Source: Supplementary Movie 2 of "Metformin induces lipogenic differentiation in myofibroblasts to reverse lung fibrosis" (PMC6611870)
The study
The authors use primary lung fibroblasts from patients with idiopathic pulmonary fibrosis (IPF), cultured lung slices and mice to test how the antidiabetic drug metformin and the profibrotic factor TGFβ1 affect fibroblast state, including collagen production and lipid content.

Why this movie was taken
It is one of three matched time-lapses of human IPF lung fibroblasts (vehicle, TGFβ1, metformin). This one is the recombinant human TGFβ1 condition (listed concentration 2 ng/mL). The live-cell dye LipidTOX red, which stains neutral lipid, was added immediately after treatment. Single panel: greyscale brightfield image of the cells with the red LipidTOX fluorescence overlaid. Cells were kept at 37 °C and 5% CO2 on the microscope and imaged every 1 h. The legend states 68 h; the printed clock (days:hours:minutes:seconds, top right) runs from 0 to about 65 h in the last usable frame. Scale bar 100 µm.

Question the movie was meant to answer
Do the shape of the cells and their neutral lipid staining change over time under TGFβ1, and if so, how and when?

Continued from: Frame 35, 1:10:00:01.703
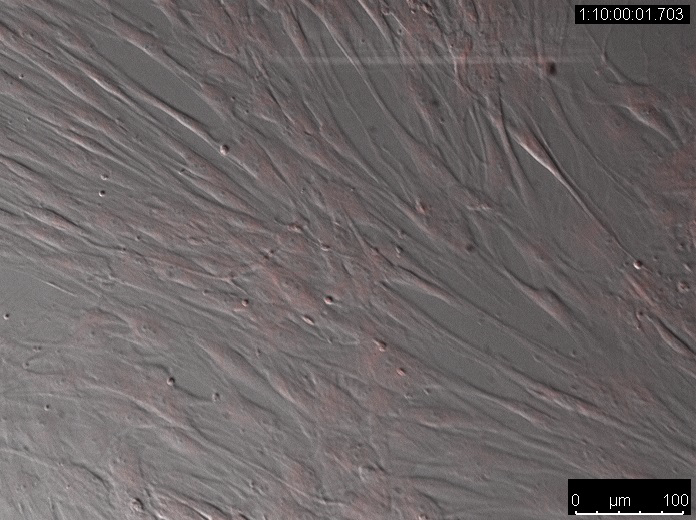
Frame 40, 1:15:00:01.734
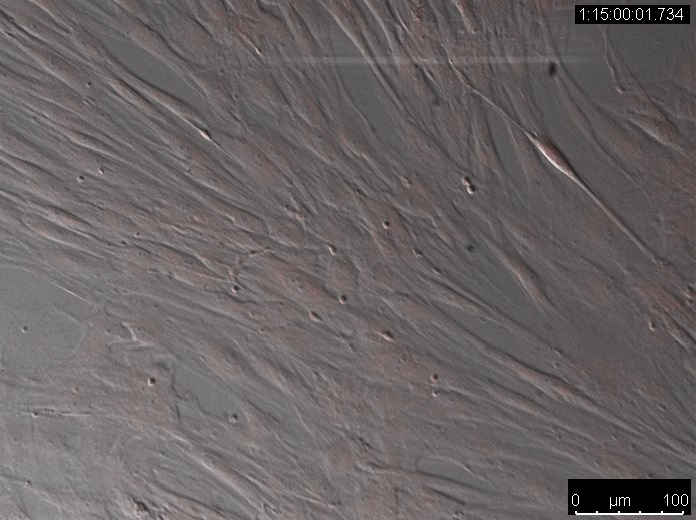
The fibroblast by the central gap releases its rear slowly and starts forward again. After 37 hours its body advances about 20 µm toward its long process and tightens into a smooth spindle, while the opposite end draws out into a thin thread. This fits tension between two anchorages, so the earlier reversal was probably a temporary recoil rather than a lasting switch in leading end.

Nearby, a small ragged, stained cell shrinks stepwise into two tiny refractile bodies by 38 hours. They look too small for daughter cells, so death is more likely; if this is the small partner seen at 31 hours, the division I favoured then is less certain.

The rest of the sheet spreads more quickly. Curved, ruffled edges show across the central bundle and extend beside a lower-left gap, probably lamellipodia of broad, flat cells, and the relief of the whole sheet falls to about 40% below its early level. Refractile spindles and small bodies stay sharp, so focus loss is an unlikely cause. TGFβ1 could promote this adhesion and thinning, although space-filling by crowded cells could do the same.

LipidTOX concentrates in the spindle as it narrows, without general droplet gain.

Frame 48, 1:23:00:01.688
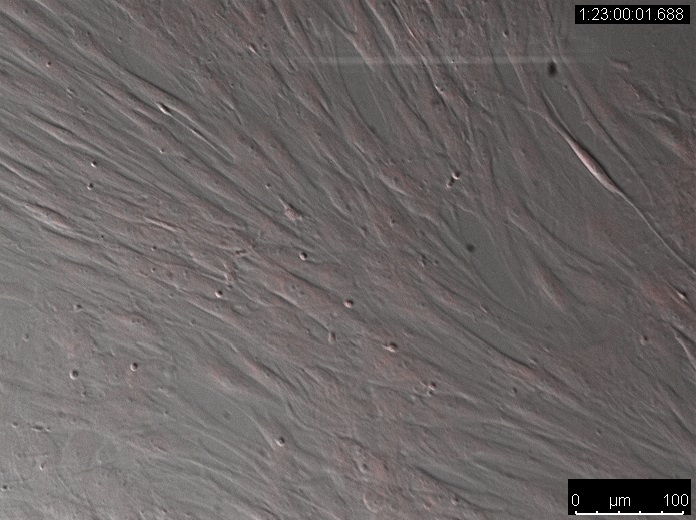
The fibroblast by the central gap is shuttling between two anchorages rather than migrating steadily. Its body advances roughly 80 µm by 44 hours, then slips back about 50 µm in three hours, staying a narrow spindle. On the outward run its thin rear thread bends into a curve, so it probably bears little tension; a stronger attachment along the neighbouring strand may help pull the body back. The reversal at 34 hours was therefore part of repeated back-and-forth movement, not the one-off recoil I suggested.

Flat cells by the lower-left gap spread over much of the open ground, and by 46–47 hours their ruffled edges flatten or merge with neighbours. Increased adhesion under TGFβ1 is possible, but space-filling alone would suffice, and most bundled cells stay slender.

The two tiny refractile bodies never respread, favouring death. LipidTOX remains diffuse and thickness-dependent, without general droplet gain.

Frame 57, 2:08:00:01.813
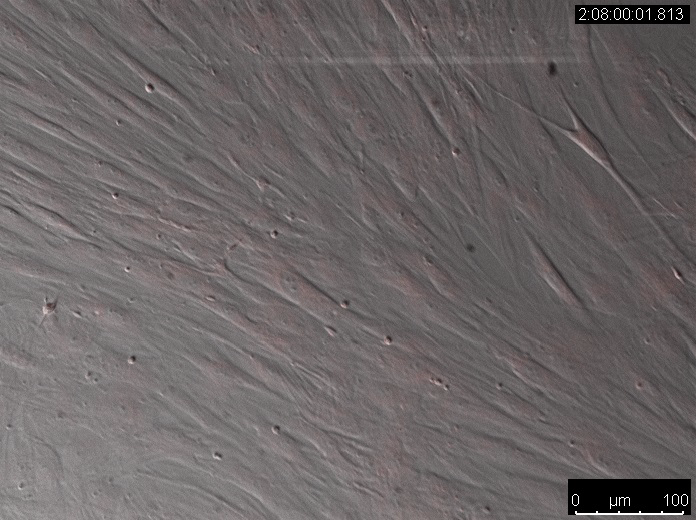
The fibroblast by the central gap becomes tripolar again, so choosing between attachment paths looks like a recurring part of its shuttling rather than a single steering decision. Its body first completes the return run begun at 44 hours, moving roughly another 40 µm the same way, mostly in the first hour, then broadens at its upper end. By 52 hours it has forked into a long and a shorter process, and by 56 the body slips some 30 µm the other way, down its lower process, stretching a concave V between the upper two. Myosin-driven tension on two adhesions probably explains this; TGFβ1 could strengthen it.

Neighbours narrow the central gap with thin processes and fill much of the upper-left spaces, making the sheet low and continuous, with only a little further loss of relief since 39 hours. A cell below the central gap sharpens into a spindle instead, so not every cell flattens or stays flat.

At the lower left, a small, spiky, LipidTOX-rich cell appears at 53 hours, held by fine strands as if a spread cell had pulled in around its old attachments, and it has not respread by 56. With small bodies beside it, death seems likelier than normal mitosis, though division is not excluded.

LipidTOX remains faint and diffuse elsewhere, without sustained droplet gain.

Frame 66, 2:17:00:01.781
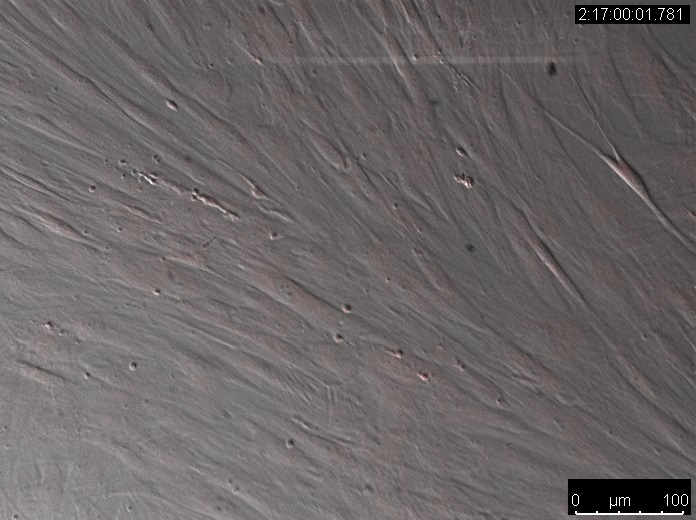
Several fibroblasts now break up, probably by apoptosis, while the surrounding sheet stays aligned. The spiky, LipidTOX-rich cell at the lower left leaves only small bodies by 59 hours, strengthening the case for death. Beside the central gap, small paired bodies become a blebbed cluster by 60 hours that never respreads. By 64 hours, beaded fragments line over 100 µm of the left central bundle, as if one or more elongated cells fragmented in place. Crowding or nutrient depletion could contribute; a TGFβ1 effect cannot be singled out.

The tripolar fibroblast holds nearly still until 60 hours, then its body retreats about 40 µm along its lower process by 65, stretching the two upper processes into a narrower V. The lower attachment probably now wins the contractile tug-of-war. The cell below broadens, then thickens and slims into a long spindle, so spreading remains reversible.

At 65 hours the sheet is still aligned but much smoother: its relief is about 45% below the first nine hours, although a few spindles and the fresh fragments are as sharply outlined as ever. Most cells have therefore probably thinned and spread, which fits a slow TGFβ1 response without proving one. LipidTOX is down to about a third of its starting signal in the cells, concentrated in thick bodies and fragments, and no sustained gain in neutral-lipid droplets has appeared.

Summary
These crowded IPF fibroblasts work as an aligned but mobile sheet. Contacts with neighbours probably guide actomyosin-driven crawling, so cells change places while the bundles keep their direction. From 0 to 11 h, long, thick spindles slid past one another. By 13–22 h they sorted into strands with clearer gaps, and the sheet began to lose relief. One fibroblast by the central gap became tripolar at 22 h, crossed by 26 h, shuttled along its path, and was tripolar again by 52 h. Cells rounded or paired briefly at 4, 18 and 31 h, probably in division. Broad cells with ruffled edges spread into gaps from about 34–38 h, and several cells fragmented between 53 and 65 h. LipidTOX faded smoothly throughout, despite local brightening in thick cells.

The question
Shape does change, slowly. Relief holds steady for about nine hours, is a fifth lower by 19 h, about 40% lower by 39 h, and then nearly levels off, ending about 45% lower at 65 h. It falls in every part of the field, while the sharpest spindles and fragments stay just as crisp, so focus loss is unlikely; thinner, better-spread cells in a confluent sheet are the likeliest cause. The vehicle field shows no comparable loss over the same period. This supports a TGFβ1 effect, but it is one field each, and the TGFβ1 field began with about twice the vehicle's relief. Myofibroblast identity still needs α-smooth muscle actin or collagen measurements.

LipidTOX does not accumulate: cells lose about two-thirds of their signal, half of it within about 20 h, with no clear droplet gain. This fade cannot be credited to TGFβ1, because vehicle cells brighten for 2–5 h and then lose nearly all visible signal. Bleaching or dye loss probably dominates in both. The early brightening is absent under TGFβ1, which may mean less lipid or dye uptake, but the display settings appear to differ between movies. Under metformin the signal peaks near 15 h, falls, then returns as granules after about 40 h as the cells shrink and break up, so late bright granules there are not simple evidence of healthy storage. Elsewhere, IPF lung fibroblasts given TGFβ1 for 96 h contained few lipid droplets and more α-smooth muscle actin (PMC11209726), which agrees with the direction seen here.

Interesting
First, the tripolar fibroblast stays thick, mobile and LipidTOX-positive at 65 h while most neighbours look flat. It may be a less TGFβ1-responsive cell, or simply lie on top of the sheet. The contrast is clear, but its cause is uncertain. Tracking cells with a SMAD reporter, then staining α-smooth muscle actin and perilipin-2, would test this.

Second, beaded fragments line over 100 µm of a left central strand by 64–65 h, as if elongated cells died while still attached. I am fairly confident of fragmentation, but not of apoptosis or its trigger. A live caspase-3/7 reporter, with and without TGFβ1, fresh medium or LipidTOX, would separate the causes.

Third, bundle direction survives 65 h of cell exchange and gap opening: local orientation typically ends within about 5° of where it began. Aligned matrix may store this direction, or neighbour contacts may suffice. The persistence is clear, but the mechanism is a guess. Fibronectin and collagen imaging, followed by reseeding cells on decellularised matrix, would test it.

